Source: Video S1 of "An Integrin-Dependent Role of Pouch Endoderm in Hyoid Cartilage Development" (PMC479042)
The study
The authors examine how the cartilages of the hyoid (second) pharyngeal arch develop in zebrafish, comparing wild-type embryos with an integrinα5 mutant, and ask what the pharyngeal endoderm and neural crest each contribute.

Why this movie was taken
It is a wild-type reference for the symplectic (SY) region, a rod-like part of the hyoid cartilage. A live, anaesthetised fli1-GFP embryo was filmed by confocal microscopy from 38 to 86 hours post fertilization at 28.5 °C. Green is GFP in crest-derived cells of the arches and later in cartilage and bone; pouches appear as dark, non-expressing gaps. Stacks (about 80 µm, 2 µm steps) were taken every 10 min; single sections were chosen by hand to follow cells, so depth and framing may shift. Early labels: 1, mandibular arch; 2, hyoid arch; p1 and arrow, first pouch. A red arrowhead marks cells being followed. Blue, late, is pseudocolour added on SY cartilage. No clock or scale bar is visible in the two frames seen.

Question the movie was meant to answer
Where are the cells that form the SY cartilage, and how do they behave over time?

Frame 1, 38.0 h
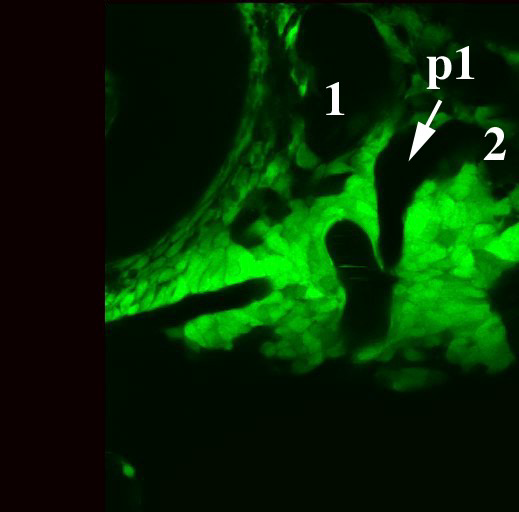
The cranial neural crest has filled the first two pharyngeal arches but has not yet built recognizable cartilage. Fli1-GFP marks these crest cells (and, in this line generally, endothelium), while the unlabelled epithelia and probably the mesodermal muscle cores between them appear as gaps. The endoderm of the first pouch, p1, separates the mandibular arch, toward the eye, from the hyoid arch behind, tapering to a narrow tip between them. A blunt unlabelled structure next to that tip, capped by mandibular crest, is probably a vessel lumen, perhaps the first aortic arch: a short single-line streak crosses it, as a blood cell passing during the scan would leave.

Zebrafish arch crest normally condenses, secretes matrix and differentiates into chondrocytes, which intercalate into ordered stacks (in the mandibular arch, PMC4207671). The symplectic is such a rod within the hyoid skeleton. In other work, pharyngeal endoderm supports crest survival and skeletal patterning, so the movie asks where symplectic precursors start relative to p1 and whether they move, divide or rearrange to form the rod.

At 38 h the hyoid crest is still a compact mesenchyme: closely packed, rounded or polygonal cells border the pouch, and more elongated cells lie ventral to its tip. No single-file stack is visible. Symplectic precursors could already be specified here, but GFP reports crest identity, not cartilage fate, so only following cells can locate them.

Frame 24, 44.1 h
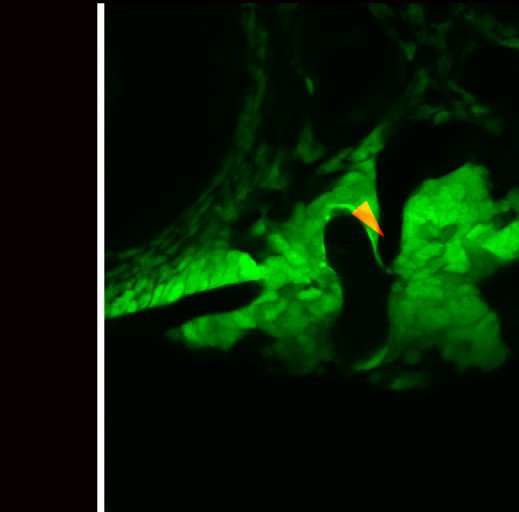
The hyoid crest is still an uncondensed-looking packed mesenchyme, as expected, because little developmental time has passed. The opening view is held still until 43.6 h on the label, so only two recorded steps separate this view from the first, probably well under an hour; the early labels run ahead of the embryo's age. Crest cells still border the narrow ventral end of p1, with no rod or single-file stack, and the pouch keeps its position between the arches. The arrowhead now marks this ventral end, beside a thin sliver of mandibular-side crest, making it the place to watch for symplectic precursors. Endoderm here could be supplying survival or patterning signals, but the frame cannot show that, nor whether the neighbouring cells are already committed.

A fine GFP-positive rim now outlines part of the vessel-like structure, as expected of endothelium around a lumen, though flattened crest could look the same. GFP is weaker around the eye and in parts of both arches, but a changed focal plane could explain this without lost cells or expression.

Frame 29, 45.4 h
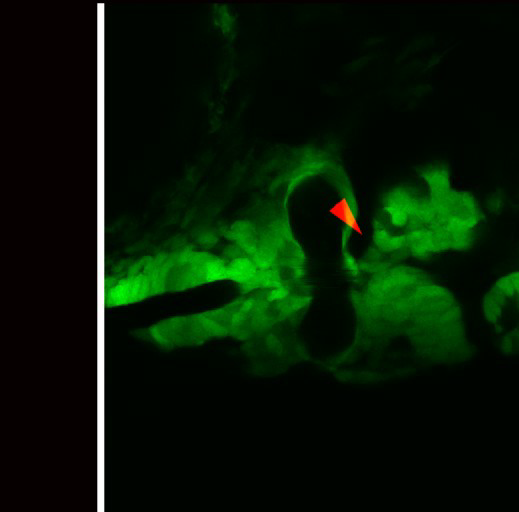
The hyoid crest now looks regionally organized, with ventral cells starting to order themselves while the region beside p1 remains a packed mesenchyme. Long, narrow ventral cells lie side by side in a fan, whereas dorsal cells stay rounded or polygonal. This resembles early stacking before cartilage forms, probably in the ceratohyal region, so "uncondensed" no longer fits the whole arch. GFP cannot confirm chondrocyte fate.

An unlabelled cleft enters from behind and separates the two groups, which stay joined by a small bridge of crest at the ventral end of p1. That bridge, where the arrowhead still points, is a plausible source of symplectic cells, but no rod has formed. Much of the cleft's widening coincides with fading crest around the eye and a more posterior crest ring coming into view, so a deeper or shallower section probably exaggerates it. The notch in the dorsal group could likewise be muscle or nerve entering the section rather than lost crest.

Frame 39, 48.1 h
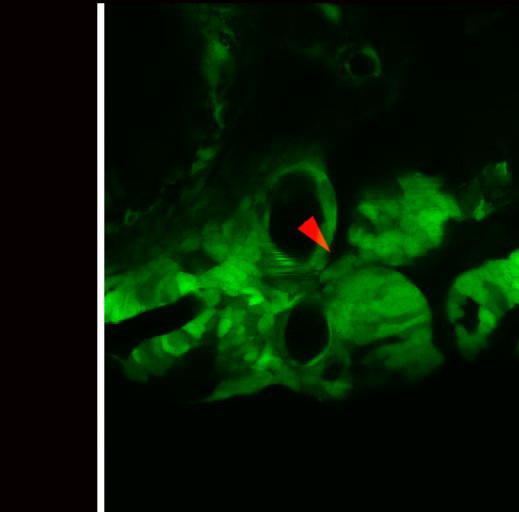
The ventral hyoid crest continues to organize, and a small group at the end of p1 is becoming distinguishable, but no symplectic rod has formed. Long cells in the ventral fan are more clearly aligned, with unlabelled slits between their rows; this fits ordering before chondrogenesis, though the slits could be early matrix or intruding unlabelled tissue. The dorsal cells stay rounded. Between the groups, the bridge by the arrowhead tapers from the dorsal mass, then appears as a short wedge of narrow cells lying along the top of the fan. These are plausible symplectic precursors, but their separation from the dorsal crest appears only at the end, so a new section could explain it.

The neighbouring lumen narrows at its waist into two GFP-rimmed profiles. With local scan streaks suggesting pulsation, it is probably one blood vessel bending through the section; a companion section of this embryo shows a single lumen here. The dorsal notch has filled, arguing against crest loss.

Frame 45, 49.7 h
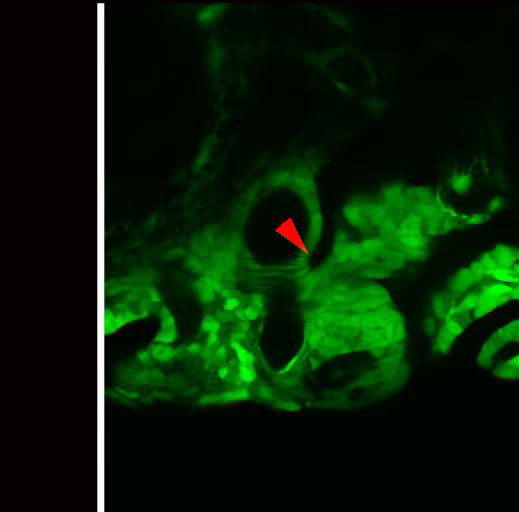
The symplectic region is still a junction of packed crest rather than a rod, and its cells are continuous with both parts of the hyoid arch. By the arrowhead, the dorsal crest gradually rejoins the bridge and now tapers as an unbroken strip along the upper edge of the ventral group. The separation I noted at 48.1 h was therefore probably a section effect, and dorsal crest remains a possible source of symplectic cells alongside local ones. No cell can be followed clearly enough to show migration or division.

Ventral cells stay elongated along the top, but many deeper ones now look short and polygonal, so their alignment varies with depth or is still being remodelled. The slits give way to a broad unlabelled space within the ventral arch, favouring muscle or other unlabelled tissue over early cartilage matrix. A changing section probably contributes, since the more posterior arch also changes profile. Recurring streaks between the two GFP-rimmed lumens strengthen the case for a pulsating vessel.

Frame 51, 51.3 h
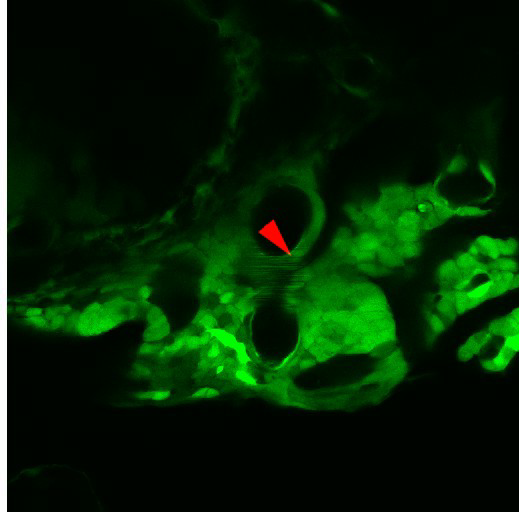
The hyoid crest is still sorting into a skeleton-forming mass and surrounding tissues, with no symplectic rod yet. At the arrowhead, a dim strip of crest still joins the dorsal and ventral hyoid groups, so precursors could come from either, and I cannot trace any cell moving or dividing. Ventrally, densely packed short cells now sit above a clean, spindle-shaped unlabelled space wrapped by long, thin GFP-positive strands. That arrangement strengthens the case for a muscle core sheathed by crest-derived connective tissue, though GFP does not identify muscle. The dorsal cells look rounder and more individually outlined, which could reflect early matrix between them or simply a sharper section.

In the mandibular arch, a similar unlabelled gap widens mostly by 50.5 h, then holds, which suggests a section change more than growth. Crest lines a deep cleft there, probably the forming mouth; the extra anterior crest at 51.3 h is reframing. Both GFP-rimmed lumens persist, with streaks recurring between them, consistent with a pulsating vessel.

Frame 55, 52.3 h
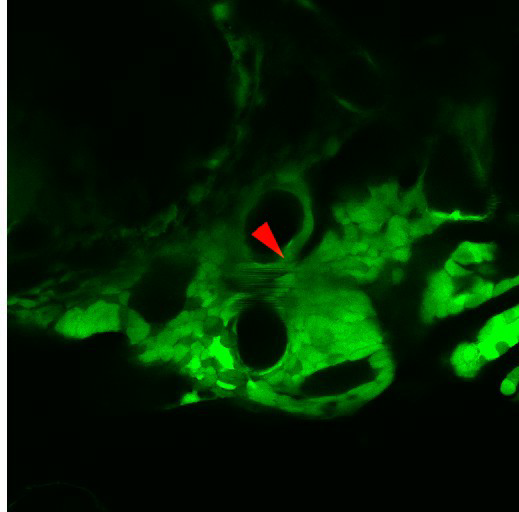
The symplectic region is still unstacked mesenchyme, but narrow, elongated crest cells now run from the arrowhead bridge along the ventral edge of the dorsal hyoid group. They could be precursors aligning or entering the strip. However, they appear mainly between 52.1 and 52.3 h, as the dorsal cells also become sharply separated and the posterior arches change profile, so a new section is the simpler explanation. No cell can be traced migrating or dividing, and the earlier hint of matrix between dorsal cells remains unproven.

At 51.3–51.5 h, a small bright GFP-positive body sits in a dark halo within the dorsal crest, then is lost from view. It resembles debris of a dying, perhaps engulfed, crest cell, though a single body leaving the section says little about survival.

The ventral muscle-like core keeps its crest sheath. In a posterior arch, crest forms a ring around an unlabelled core at 52.1 h, then a solid cap, consistent with sectioning toward that sleeve's end.

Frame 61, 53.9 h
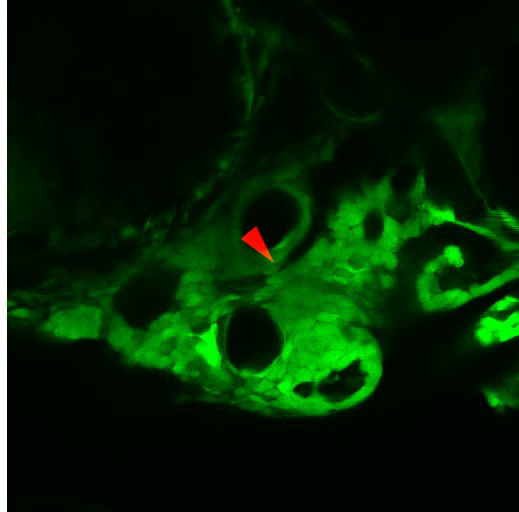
The dorsal hyoid crest is beginning to show the layout of a future cartilage, although no symplectic rod has formed. The narrow cells beneath the dorsal group persist as a short, parallel series ending near the arrowhead bridge. Because they last about 1.5 h, my earlier explanation that a new section produced them is less convincing, and early alignment of symplectic precursors becomes more plausible. I still cannot trace a migrating or dividing cell.

Within the dorsal group, crest cells come to surround a small gap that opens between 52.6 and 53.1 h, then holds its size. The zebrafish hyosymplectic later has a foramen for a facial nerve branch, so this could be crest wrapping that nerve, though GFP does not label it.

In the ventral core, a GFP-positive projection appears at 53.4 h and a partition splits the space by 53.6 h. This may be connective tissue separating muscles, but the posterior arch's ring opens into a hook over the same period, so changing depth probably contributes.

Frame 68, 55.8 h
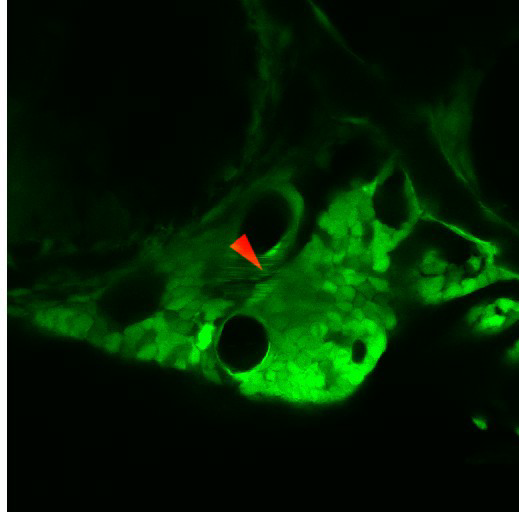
The hyoid crest in this section now forms one continuous sheet from its dorsal group to its ventral group, still without a symplectic rod. Polygonal cells occupy the former posterior cleft by 54.4 h and remain there, so the two groups probably meet here as packed mesenchyme. No cell is seen migrating or dividing to close the cleft, and the posterior arch's hook becomes a lumpy cluster over the same period, so a new depth explains most of the change.

The narrow parallel cells beneath the dorsal group give way to broader polygonal ones, weakening my 53.9 h suggestion that symplectic precursors were aligning there. Crest beside the arrowhead stays dim and poorly resolved.

The muscle-like core shrinks by 54.4 h, partly reopens at 55.2 h, then nearly disappears, as expected if the section skims its edge. A second, smaller space opens dorsal to it in the posterior rim by 54.4 h, persists beside it, and by 55.8 h is a smooth oval, so it is a separate structure and possibly a vessel. The possible nerve foramen also narrows and varies, but persists as a slit, so a nerve passage remains plausible. Recurring streaks between the two anterior lumens still fit a pulsating vessel.

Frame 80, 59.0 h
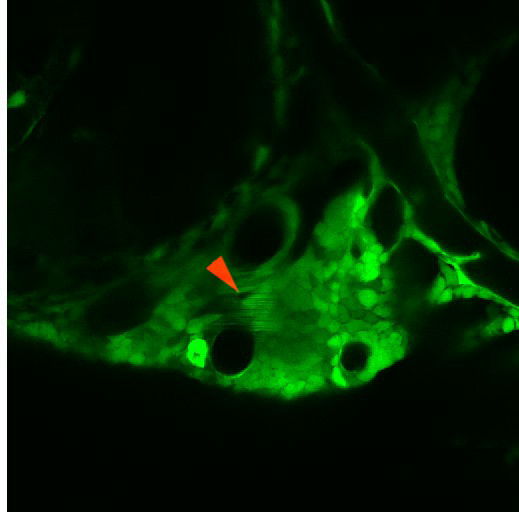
The posterior hyoid crest is beginning to look more like young cartilage, while the symplectic region still has no rod. Between the possible nerve foramen and the posterior lumen, several cells become plumper and separated by thin unlabelled borders, most clearly at 58.4–59.0 h. Early matrix between prechondrocytes is plausible, though sharper focus there could mimic it. The foramen persists, as expected for a nerve passage.

Near the arrowhead, crest forms a blunt forward edge against a fine unlabelled cleft, probably the end of p1. The marked site shifts forward and toward the anterior ventral lumen, which could mean precursors extending forward, but vessel motion smears this crest and no individual cell can be followed.

The small space in the posterior rim enlarges to a broad oval by 56.8 h, then becomes smaller and rounder. It is not the muscle-like core, which has left the section; its smooth, GFP-bright rim suggests a vessel. A companion section of this embryo supports that, showing the large anterior vessel sending a branch backward into the hyoid arch. Beside that vessel, a bright cell acquires a small unlabelled cavity, perhaps an endothelial lumen or a vacuole.

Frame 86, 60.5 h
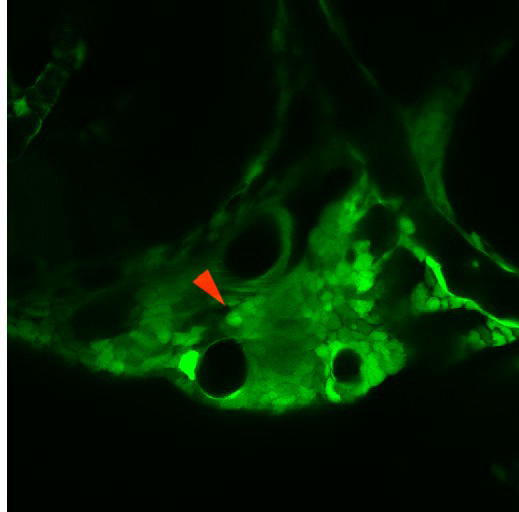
The front of the hyoid crest now resolves into separate cells, but they are not yet stacked into a symplectic rod. Motion streaks smear this edge at 59.5 and 60.0 h; when they subside at 60.5 h, a few plump, rounded cells stand at the tip beside the arrowhead, backed by packed crest. A fine unlabelled cleft, probably the end of p1, bounds their dorsal side, so endoderm could be signalling to these likely precursors at close range. The tip shifts forward relative to both anterior lumens by less than one cell width. That is too little to prove extension alone, but it continues the direction seen by 59.0 h. I see no division.

Posterior cells near the persistent foramen look rounder and more distinct, consistent with continuing prechondrogenic change, though sharper focus could contribute. The anterior ventral lumen and the posterior lumen both become somewhat larger, but unevenly from one step to the next, so pulsation or a changing section is as likely as vessel growth. The bright cell's cavity comes and goes, leaving lumen formation unproven.

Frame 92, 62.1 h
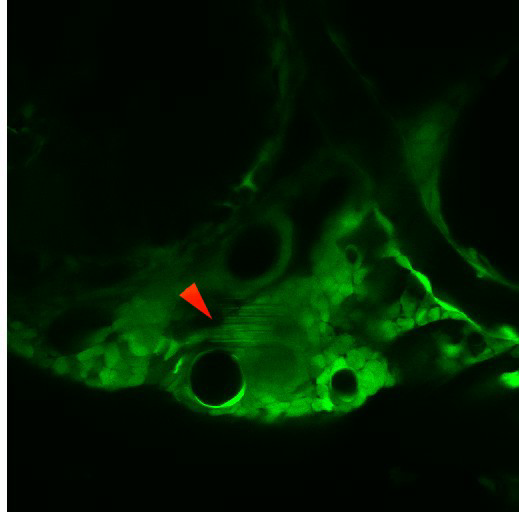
The symplectic precursors creep forward at the front of the hyoid crest without stacking into a rod. The rounded tip cells by the arrowhead reappear whenever the motion streaks clear, best at 61.1 and 61.6 h. Their leading edge moves from above the rear half of the anterior ventral lumen toward its middle, about half a cell width, and the marked site draws away from the dorsal lumen by about a cell width. This fits slow extension, though vessel movement or a changing section could contribute. I see no division.

Most other change arrives abruptly between 61.6 and 61.9 h: the bright cell beside the ventral lumen gives way to a thin curved lining while the posterior arches change profile. That points to a new section, although such a lining fits flattened endothelium. The posterior lumen narrows around 61.1–61.6 h and then partly recovers, while the anterior one also varies, consistent with pulsation or depth rather than growth.

The dorsal foramen now has a thin, complete GFP-positive rim. It could be crest sheathing a nerve, but a small vessel is now an equally good reading. Posterior crest remains divided by fine unlabelled borders, compatible with early matrix but not proof of it.

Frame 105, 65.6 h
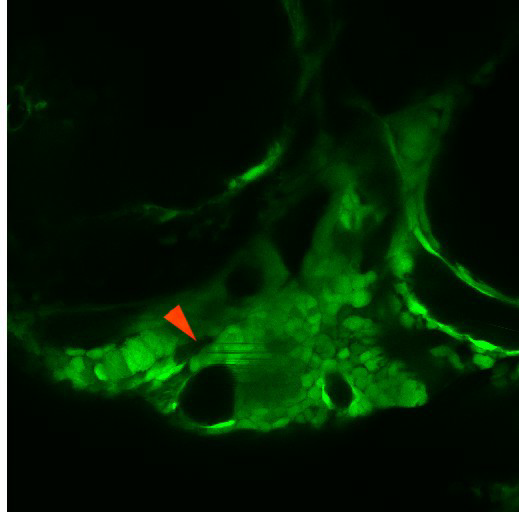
The mandibular and posterior hyoid crest now look more like young cartilage, while the symplectic precursors still form no single-file rod. Broad, blocky cells line up side by side in the mandibular arch, resembling the stacking chondrocytes of the palatoquadrate or Meckel's cartilage. They become clear only between 65.0 and 65.6 h, as the dorsal lumen's profile shrinks, so a new section probably exposed cells that were already stacking. Elsewhere, both mandibular cartilages reach a stable cell order by 66 h (PMC4207671).

At the arrowhead, the hyoid crest tapers into a tongue over the anterior ventral lumen, seen well at 63.2–64.0 h when streaks subside. By 65.6 h plump cells sit at its tip, slightly farther forward over the lumen. This continues the slow forward creep, but I cannot trace a cell moving or dividing.

The posterior hyoid crest projects progressively backward as a blunt lobe, perhaps early opercular growth. Near it, rounded and narrow cells are separated by clearer unlabelled borders, supporting matrix deposition without proving it. The rimmed foramen is last distinct at 64.5 h and probably left the section.

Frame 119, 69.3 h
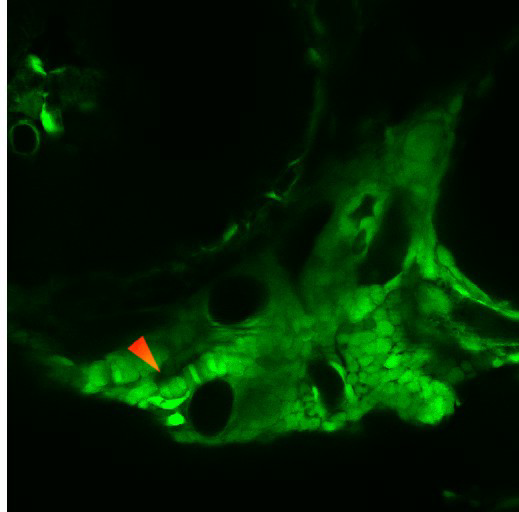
The symplectic precursors are now organizing into a rod, the first convincing stack in this movie. As motion streaks clear at 66.9 h, short cells with transverse borders line up over the anterior ventral lumen; by 68.8 h they form a nearly single-file row, and it persists at 69.3 h. At 65.6 h streaks covered this strip, so stacking may have begun before I could see it. The tip lay over the front of the lumen and now sits ahead of it, against the mandibular crest, which supports forward extension. Intercalation like that in other zebrafish cartilages could narrow and lengthen the rod, but I cannot trace cells exchanging neighbours or dividing, so recruitment at the tip remains possible.

The opercular lobe becomes thicker, though much of the added posterior crest appears at 68.8–69.3 h as the neighbouring arch changes profile, implicating depth. Dorsally, bright branching cells give way to two rimmed cavities, probably vessel lumens entering the section or opening.

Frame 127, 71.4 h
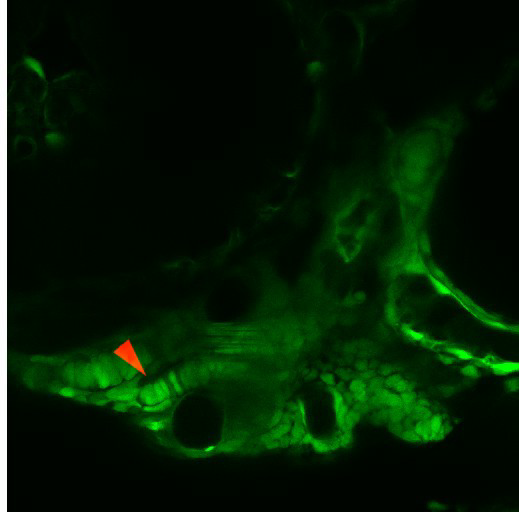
The symplectic stack is consolidating into a recognizable rod: by 71.4 h, disc-like cells with transverse borders form a row over the anterior ventral lumen, with its front against the mandibular crest. One narrow, bright cell stays recognizable throughout, with the same few plumper cells apparently ahead of it, so this front part seems to hold its order, with no visible division or insertion. The row advances slightly relative to the lumen, but a depth shift could explain that. Cells farther back may still be intercalating, but motion streaks or blur hide them from 70.6 h.

The mandibular stack just in front of and dorsal to the tip, palatoquadrate or Meckel's cartilage, is a similar row of closely packed, flattened cells, consistent with stacking in both arches.

The dorsal part of the posterior hyoid crest thins out steadily while the GFP-lined space behind it becomes more complete, so the section is probably drifting rather than cells being lost. The two dorsal cavities become one irregular, lined space by 70.6 h, fitting a connected vessel lumen, though section drift could join them too.

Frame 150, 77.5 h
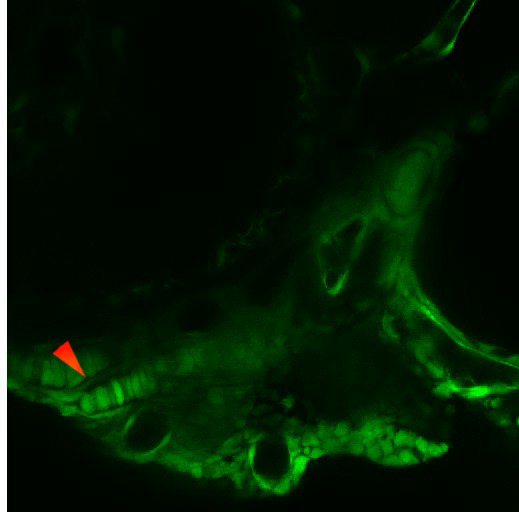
The symplectic is now a clear single-file rod of chondrocyte-like cells. As vessel-motion streaks subside, narrow discs become visible behind the bright cell by 74.6–75.4 h; they could have intercalated late or simply been hidden. The bright cell keeps its place, with the same few plump cells ahead, so the front extends without visible insertion or division. These cells occupy slightly more length, fitting cell enlargement or matrix deposition. The rod's tip gradually moves farther ahead of both ventral lumens, strengthening the case for forward growth. Thin cells along its ventral side are probably forming perichondrium.

The mandibular stack advances too, while the opercular tip shifts little, so the lower face appears to lengthen. The opercular lobe flattens into a tapered flap; a small unlabelled gap from 73.5 h lengthens into a slit, perhaps tissue remodelling or early bone matrix. Dorsal crest fades as the lined vessel profile sharpens, so changing depth probably contributes there.

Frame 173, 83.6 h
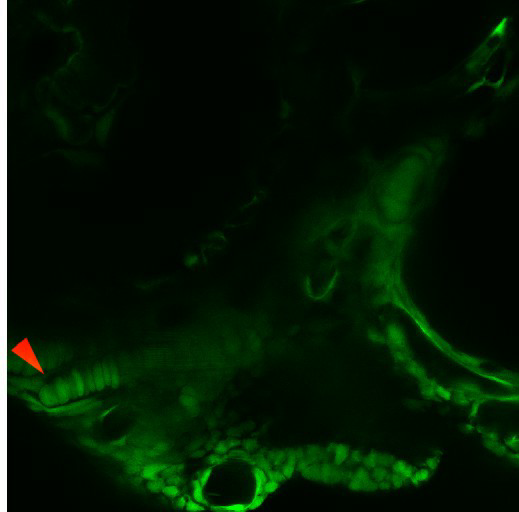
The symplectic now keeps its architecture while being carried forward with the lower face. The front of the stack moves steadily away from the opercular tip, but its exposed part gains little length, and the anterior ventral lumen travels about four fifths as far. Growth of the surrounding face therefore probably explains most of this displacement, so I should not read all of it as rod elongation. The formerly bright cell fades into line with its neighbours, with a few plump cells still ahead and narrow discs behind; I see no division or insertion. Thin ventral cells still hug the rod, as expected of perichondrium. When vessel-motion streaks ease, notably at 80.2–81.5 h, faint transverse borders continue well behind the bright discs, so the stack is already longer than its sharp front part, although growth at the dim rear remains possible.

The opercular flap becomes longer and more even in thickness as the posterior lumen moves forward, with a thin, ragged edge from 78.6 h. That lumen rounds and gains a fuller lining, while the anterior one dims, so changing depth contributes. Dorsally, crest beside the larger lined space narrows gradually into a strip, through thinning or section drift.

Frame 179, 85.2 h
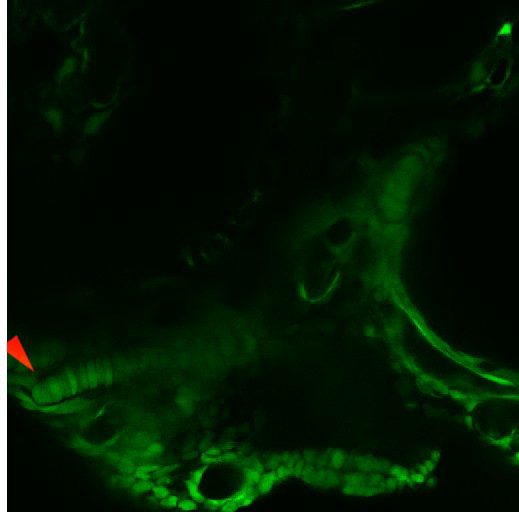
The symplectic keeps its single-file architecture while the lower face continues to carry it forward. Its tip and both ventral lumens advance by similar small amounts as the opercular tip stays put, so this interval gives little sign of elongation by the rod itself. The front cells keep their order, with thin perichondrium-like cells beneath, and I see no division or insertion.

The rear is now easier to read: from 84.4 h, as vessel-motion streaks ease, the faint transverse borders glimpsed earlier behind the bright discs form a more continuous row toward the dorsal hyoid region. The rear of the stack therefore probably lies deeper or out of focus and was not newly built in an hour.

In the opercular flap, a lengthwise slit becomes clearer and partly separates two cell layers. Early bone matrix remains possible, but GFP cannot show it. Dorsally, the crest strip fragments by 85.2 h as the neighbouring lumen gains a fuller profile, so section drift is likelier than cell loss.

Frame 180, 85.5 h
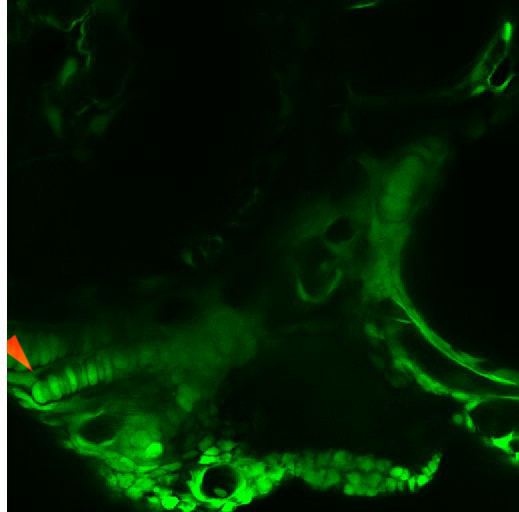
The symplectic holds its form as a single-file cartilage rod over this short interval, with no visible growth, division or neighbour exchange. Its plump tip cells and the narrow discs behind them keep their order and barely move. GFP brightens together in the rod, vessel linings and opercular flap, so a change in section or imaging is likelier than a burst of expression.

The sharper view separates the discs by unlabelled borders, as expected if chondrocytes have laid matrix between them. Behind them, a few rounder cells lead into a broad, dim part of the hyoid skeleton, which supports my view that the rod's rear was hidden rather than newly built. Just dorsal to the tip, the mandibular stack seen since 65.6 h becomes sharp again; its place beside the symplectic front makes the palatoquadrate likely, though Meckel's cartilage is possible.

A small GFP-positive body now lies inside the posterior lumen; it could be a circulating cell or endothelium cut by the section.

